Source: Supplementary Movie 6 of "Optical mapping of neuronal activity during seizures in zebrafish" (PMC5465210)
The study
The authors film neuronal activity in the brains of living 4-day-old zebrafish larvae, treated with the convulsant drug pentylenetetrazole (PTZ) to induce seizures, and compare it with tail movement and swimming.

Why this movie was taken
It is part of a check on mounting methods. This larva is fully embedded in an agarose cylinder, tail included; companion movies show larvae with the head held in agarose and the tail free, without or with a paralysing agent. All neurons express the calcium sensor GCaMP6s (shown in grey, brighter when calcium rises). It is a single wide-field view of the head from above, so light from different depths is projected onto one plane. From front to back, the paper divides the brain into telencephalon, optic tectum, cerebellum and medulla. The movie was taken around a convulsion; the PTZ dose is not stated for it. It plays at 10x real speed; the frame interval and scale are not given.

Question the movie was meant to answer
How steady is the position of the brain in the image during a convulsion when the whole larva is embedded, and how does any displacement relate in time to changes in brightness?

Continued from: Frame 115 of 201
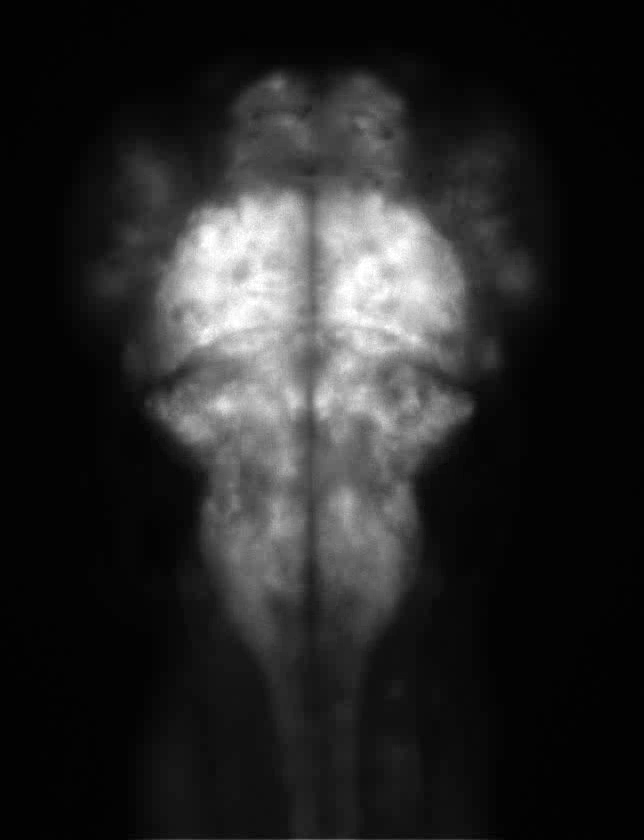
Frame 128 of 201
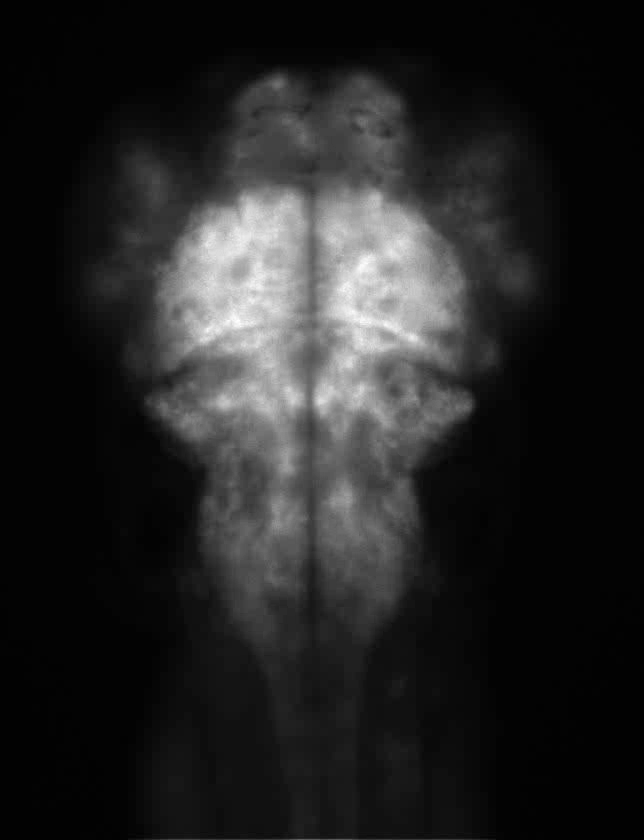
The discharge passes its peak and begins to subside, earliest and fastest in the hindbrain, with no further pull on the head. GCaMP6s peaks in the tectum near frame 117 and in the medial cerebellum about two frames later, then falls. By the end of the interval the lateral medulla has lost about a fifth of its brightness, the lateral cerebellum about 15% and the rostral cord and tectum about a tenth, the tectum mostly in its lateral parts. The caudal tectal margins and medial cerebellum keep most of theirs.

The midline and tectum–cerebellum border barely move, apart from a slow headward settling far smaller than the pulls, so the fall is probably neuronal: firing slackens and pumps clear calcium faster than it enters. Potassium currents, transmitter depletion or surviving inhibition may be ending the burst, but none can be told apart here, and slow sensor decay means firing may have dropped earlier.

Hindbrain motor regions going quiet first would fit the end of the contractions, though the movie does not show which of these neurons drive the trunk. The medial cerebellum is either still firing or decaying later. Calcium thus stays high well after the last twitch, outlasting the displacement.

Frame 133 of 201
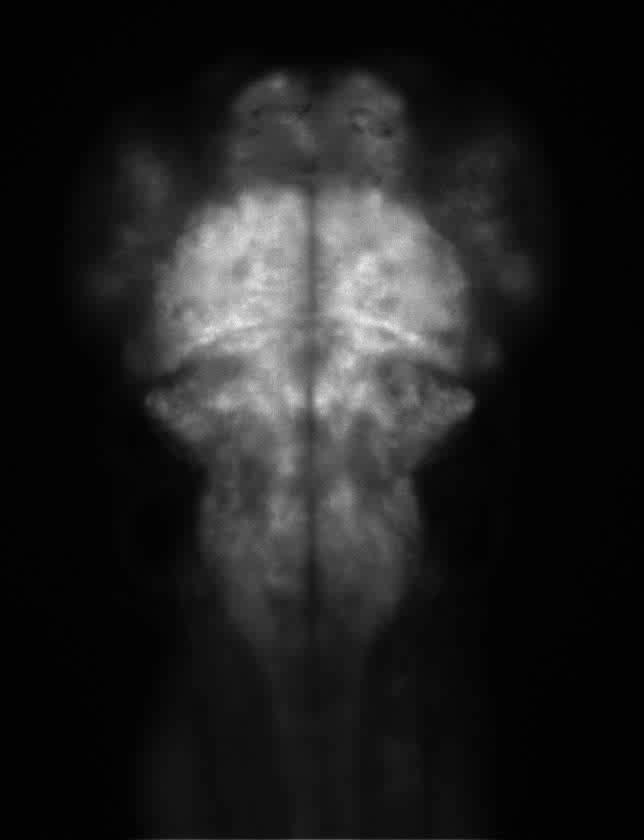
The discharge subsides across midbrain and hindbrain together, and the medial cerebellum, which had held out, now joins the decline. GCaMP6s falls in small, even steps, by about 12% in both tectal lobes, the lateral cerebellum, the medulla and the rostral cord, and by about 8% in the medial cerebellum. The medial cerebellar neurons have therefore probably slackened their firing later than their neighbours, although a slower calcium decay there could give the same lag. The caudal tectal margin and medial cerebellum still stand out, so calcium remains well above its level before the discharge.

The smoothness of the fall fits pumps clearing calcium and GCaMP6s slowly releasing it, with no new burst interrupting the decay. The trunk tissue beside the cord changes far less, which argues against a general loss of illumination. The telencephalon loses about 7%; part of that may be less light scattered from the tectum.

The midline and tectum–cerebellum border hold their positions, so this decline needs no movement to explain it: the brain is steady while calcium is still falling.

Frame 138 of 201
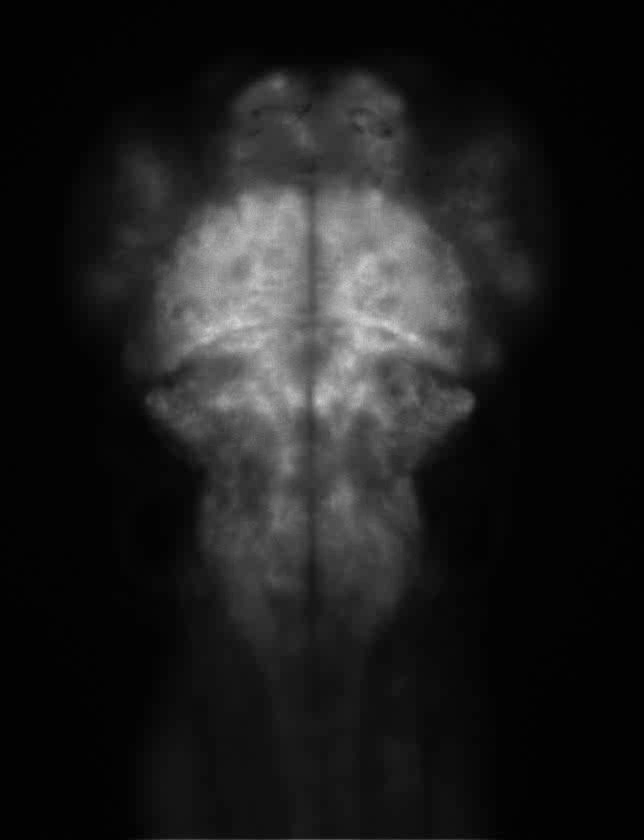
The tectum and hindbrain go on quieting together, and nothing re-ignites the discharge. GCaMP6s falls a little with each frame, by about 12–13% over the interval across the broad rostral and central tectum and the lateral cerebellum and by about a tenth in the medulla. It falls less along the caudal tectal margin and in the medial cerebellum, which now stand out together. Those two areas probably either fired later or clear calcium more slowly; dense expression there could also keep them bright. The lack of any rebound suggests that few neurons are still bursting together, although the sensor's slow decay could hide weak residual firing.

The medulla falls nearly as fast for its brightness as the tectum, so its loss looks like its own calcium draining rather than mainly less stray light. The telencephalon loses about 5%. The midline, caudal tectal border and small dark tectal spots keep their positions, so the brain stays mechanically at rest while calcium drains, still well above its level before the discharge.

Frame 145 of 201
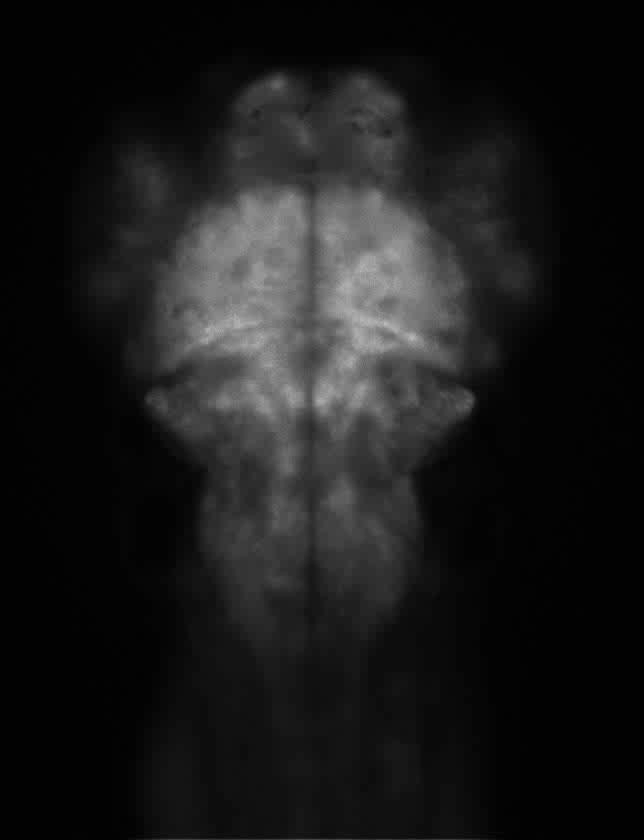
The seizure's calcium keeps draining, but a small group of neurons in one tectal lobe fires again within the decline. GCaMP6s falls in small, even steps across both lobes, the cerebellum and the medulla. From about frame 139, however, a central patch in one lobe stops falling and then brightens by a few percent while its surroundings lose about a tenth. Slow clearance or dense expression could make a patch lag but not rise, so these neurons were probably active again. The caudal tectal margin also stands out, without such a rise, so slower clearance would be enough there.

Everywhere else the decline shows no rebound, which fits pumps restoring calcium while firing tapers off. At ordinary playback rates it would span several seconds, which probably exceeds the sensor's decay after a single abrupt stop, though without the frame interval this stays a guess.

The burst does not spread to its neighbours or to the opposite lobe, so surviving inhibition or depressed synapses probably contain it. The midline and caudal tectal border hold still, so both the burst and the drainage occur without movement; the softer texture in the last frame is video compression.

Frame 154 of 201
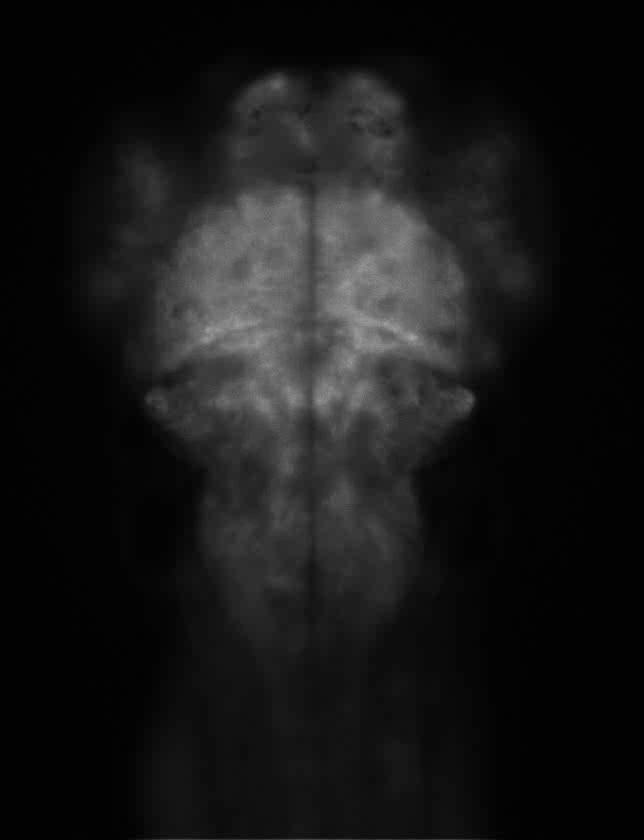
The tectum, cerebellum and medulla continue to quieten while small tectal groups take turns at firing. The central patch in one tectal lobe, briefly active just before, now fades faster than its surroundings, as expected when its neurons stop and GCaMP6s releases its calcium. In the second half of the interval a spot near the lateral edge of the same lobe brightens by about a tenth while the lobe around it keeps dimming. These are probably separate local bursts, reappearing under PTZ before the seizure's calcium has cleared; ordinary spontaneous activity could look similar.

The caudal tectal margin and medial cerebellum dim but remain distinct, so slower clearance, residual firing or denser expression are all still possible there. The telencephalon loses much less than the tectum and hindbrain, and the trunk tissue hardly changes, so the loss is concentrated where the discharge was strongest, which a general fading of illumination would not produce.

The midline, caudal tectal border and small dark tectal spots stay in place. No renewed contraction is visible, and the brain remains mechanically still well before calcium has finished falling.

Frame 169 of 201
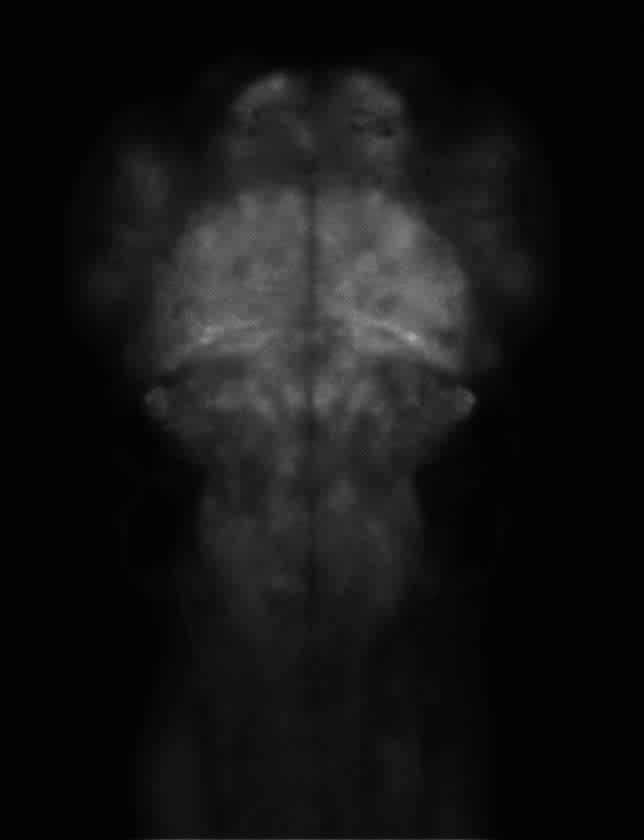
The discharge keeps draining away, but local groups of tectal neurons become more strongly active before calcium has finished falling. GCaMP6s declines smoothly in the cerebellum, the medulla and most of the other tectal lobe. From about frame 157 a lateral patch of one lobe stops falling, then brightens and widens by about a fifth. A rostrolateral patch of the same lobe joins at the end, and a rostrolateral spot in the opposite lobe flares briefly in between. These bursts are broader than those seen so far during the decline.

A rise in one patch while its partner dims cannot be slow calcium clearance or a change in illumination, and with the midline and caudal tectal border fixed, movement is an unlikely cause. The larger patches' diffuse look suggests neuropil or deeper cells. Some tectal circuits have therefore probably regained excitability, with PTZ still weakening inhibition, while depressed synapses or surviving inhibition may keep the bursts local; ordinary spontaneous or visually driven activity could look similar.

A small spot on the active lobe's caudal margin stays bright as its surroundings fade, which favours dense expression there, though persistent firing remains possible. This activity, like the bursts before the convulsion, comes without visible displacement.

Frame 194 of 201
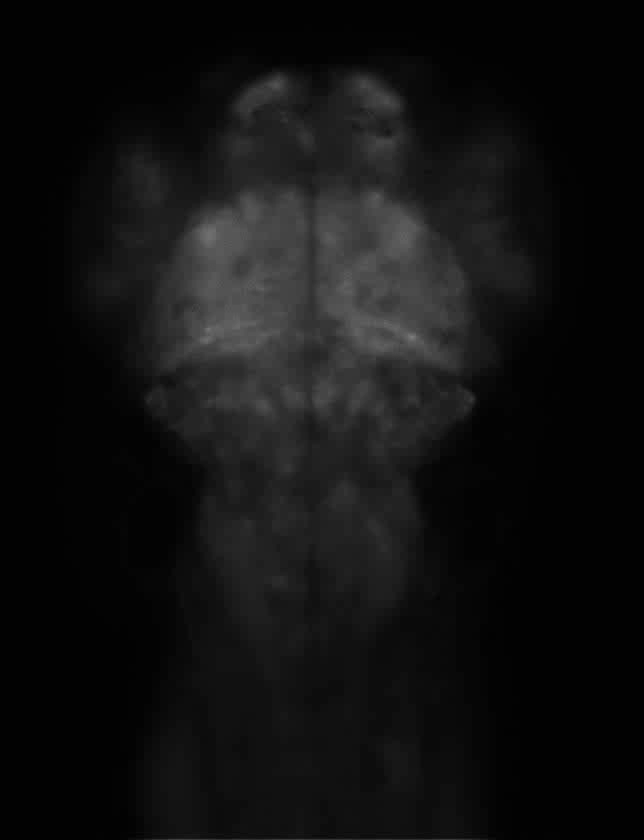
The tectum is back to producing small bursts that stay local, first in one lobe and then in the other, while the last of the seizure's calcium drains. The rostrolateral patch that had just become active brightens further, peaks before mid-interval and then fades, while the lateral activity in the same lobe subsides. As it fades, a rostrolateral spot in the opposite lobe lights up late. Both lie about where the foci that preceded the convulsion appeared, so these sites are probably especially excitable under PTZ, perhaps through retinal input or recurrent connections. The sequence could reflect commissural transmission, but independent bursts would look the same.

Neither burst recruits its surroundings: GCaMP6s keeps falling across the rest of the tectum, the medial cerebellum and, faintly, the medulla. Surviving inhibition or post-seizure depression may contain them. The caudal-margin spot now dims too, so dense expression alone does not explain its earlier brightness. The midline and caudal tectal border stay fixed, so these bursts again occur without detectable displacement.

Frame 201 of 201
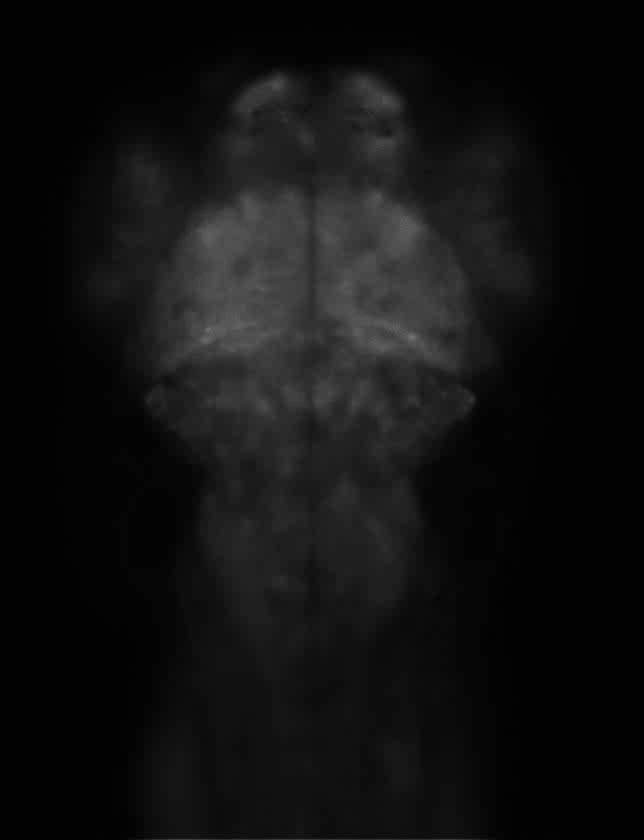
The late tectal burst ends without spreading, and the brain settles into a quiet, motionless state. The rostrolateral spot that lit up at the end of the last interval fades gradually into its surroundings, as expected when a small group stops firing and GCaMP6s releases its calcium. The diffuse patch in the opposite lobe fades too, so there is no sign of the burst crossing back. The rest of the tectum and the medial cerebellum dim slightly, while the telencephalon and medulla hold nearly steady. Surviving inhibition or post-seizure depression probably still contains these groups.

The midline and caudal tectal border stay fixed. Across the whole movie, full embedding thus left brief, mainly head-to-tail displacements, clustered around the steep rise of calcium in tectum and hindbrain and its second surge. Calcium began rising before the first pull and stayed high long after the last, so movement cannot account for the whole signal, although the abrupt jumps during the pulls remain partly optical.

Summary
PTZ blocks GABA-A receptors, weakening the inhibition that keeps excitation local; GCaMP6s reports the resulting calcium, slowly. Times are frame numbers because the frame interval is unknown. Until frame 61, small tectal and hindbrain groups fired without spreading. From 62 the lateral cerebellum and medulla rose on both sides, then both tectal lobes (66–75), and activity filled in until 90. At 91 the rise steepened as the head was pulled tailward, and by 98 tectum, cerebellum and medulla were discharging together. The telencephalon gained less, some of it perhaps scattered light. After 103 the tectum flattened and the caudal hindbrain faded; a second pull (109) and a weaker third (113–114) came with a renewed surge. The tectum peaked near 117 at about 3.6 times its quiet level. The lateral medulla emptied first, the caudal tectal margin and medial cerebellum last. Local tectal bursts reappeared from 139. By 201 the brain was quiet, probably through surviving inhibition or post-seizure depression.

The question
Largely answered for this larva. Before 91 the brain did not measurably move. At 91 it shifted caudally by about 4% of the tectum's width at the cerebellum and medulla and half that at the telencephalon, with almost no sideways motion. It slipped back by a third by 93, held until 95 and recoiled by 97–98. The pulls at 109 (about 3%) and 114 (about three quarters of that) each reversed in about a frame. Afterwards only a slow headward settling remained, far smaller than the pulls. Calcium rose for about 30 frames before the first pull, kept rising while displacement shrank or held, and stayed high without movement, but its steep phase and the first pull share one frame and cannot be ordered. The companion movies help: the tail-free larva's hindbrain moved about a tenth as much between frames and the paralysed larva's not measurably, yet their tectum brightened just over threefold. Most of the signal therefore does not need movement, and muscle contraction is the likely cause of the pulls. Jumps during pulls may still be partly optical, and vibration faster than the frame interval would be missed.

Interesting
First, the hindbrain led the build-up (62) and emptied first (half-decay near 133 in the lateral medulla, 142 in the tectum and 150 in the medial cerebellum). A caudal-to-rostral ictal wave has been reported in PTZ larvae (PMC9139036), but another study found anterior-to-posterior spread (PMC6424556). The order here is clear, its cause uncertain, since regions may clear calcium at different rates; light-sheet imaging with voltage indicators would test it.

Second, rostrolateral tectal foci recurred before and after the seizure, suggesting especially excitable sites, perhaps driven by retinal input. I am moderately confident about the location, less about the cause. Imaging in darkness or after eye removal, and silencing these foci, would test it.

Third, at 201 the lateral medulla is about 7% dimmer than in the quiet period near 52, while the caudal tectal margin is still nearly half brighter and the medial cerebellum more than a quarter brighter. Reduced activity after ictal events is known (PMC9139036), so this could be regional post-seizure depression beside lingering calcium. Confidence is low, since bleaching and focus drift could contribute. Longer recordings with a calcium-insensitive red reference and hindbrain electrophysiology would test it.

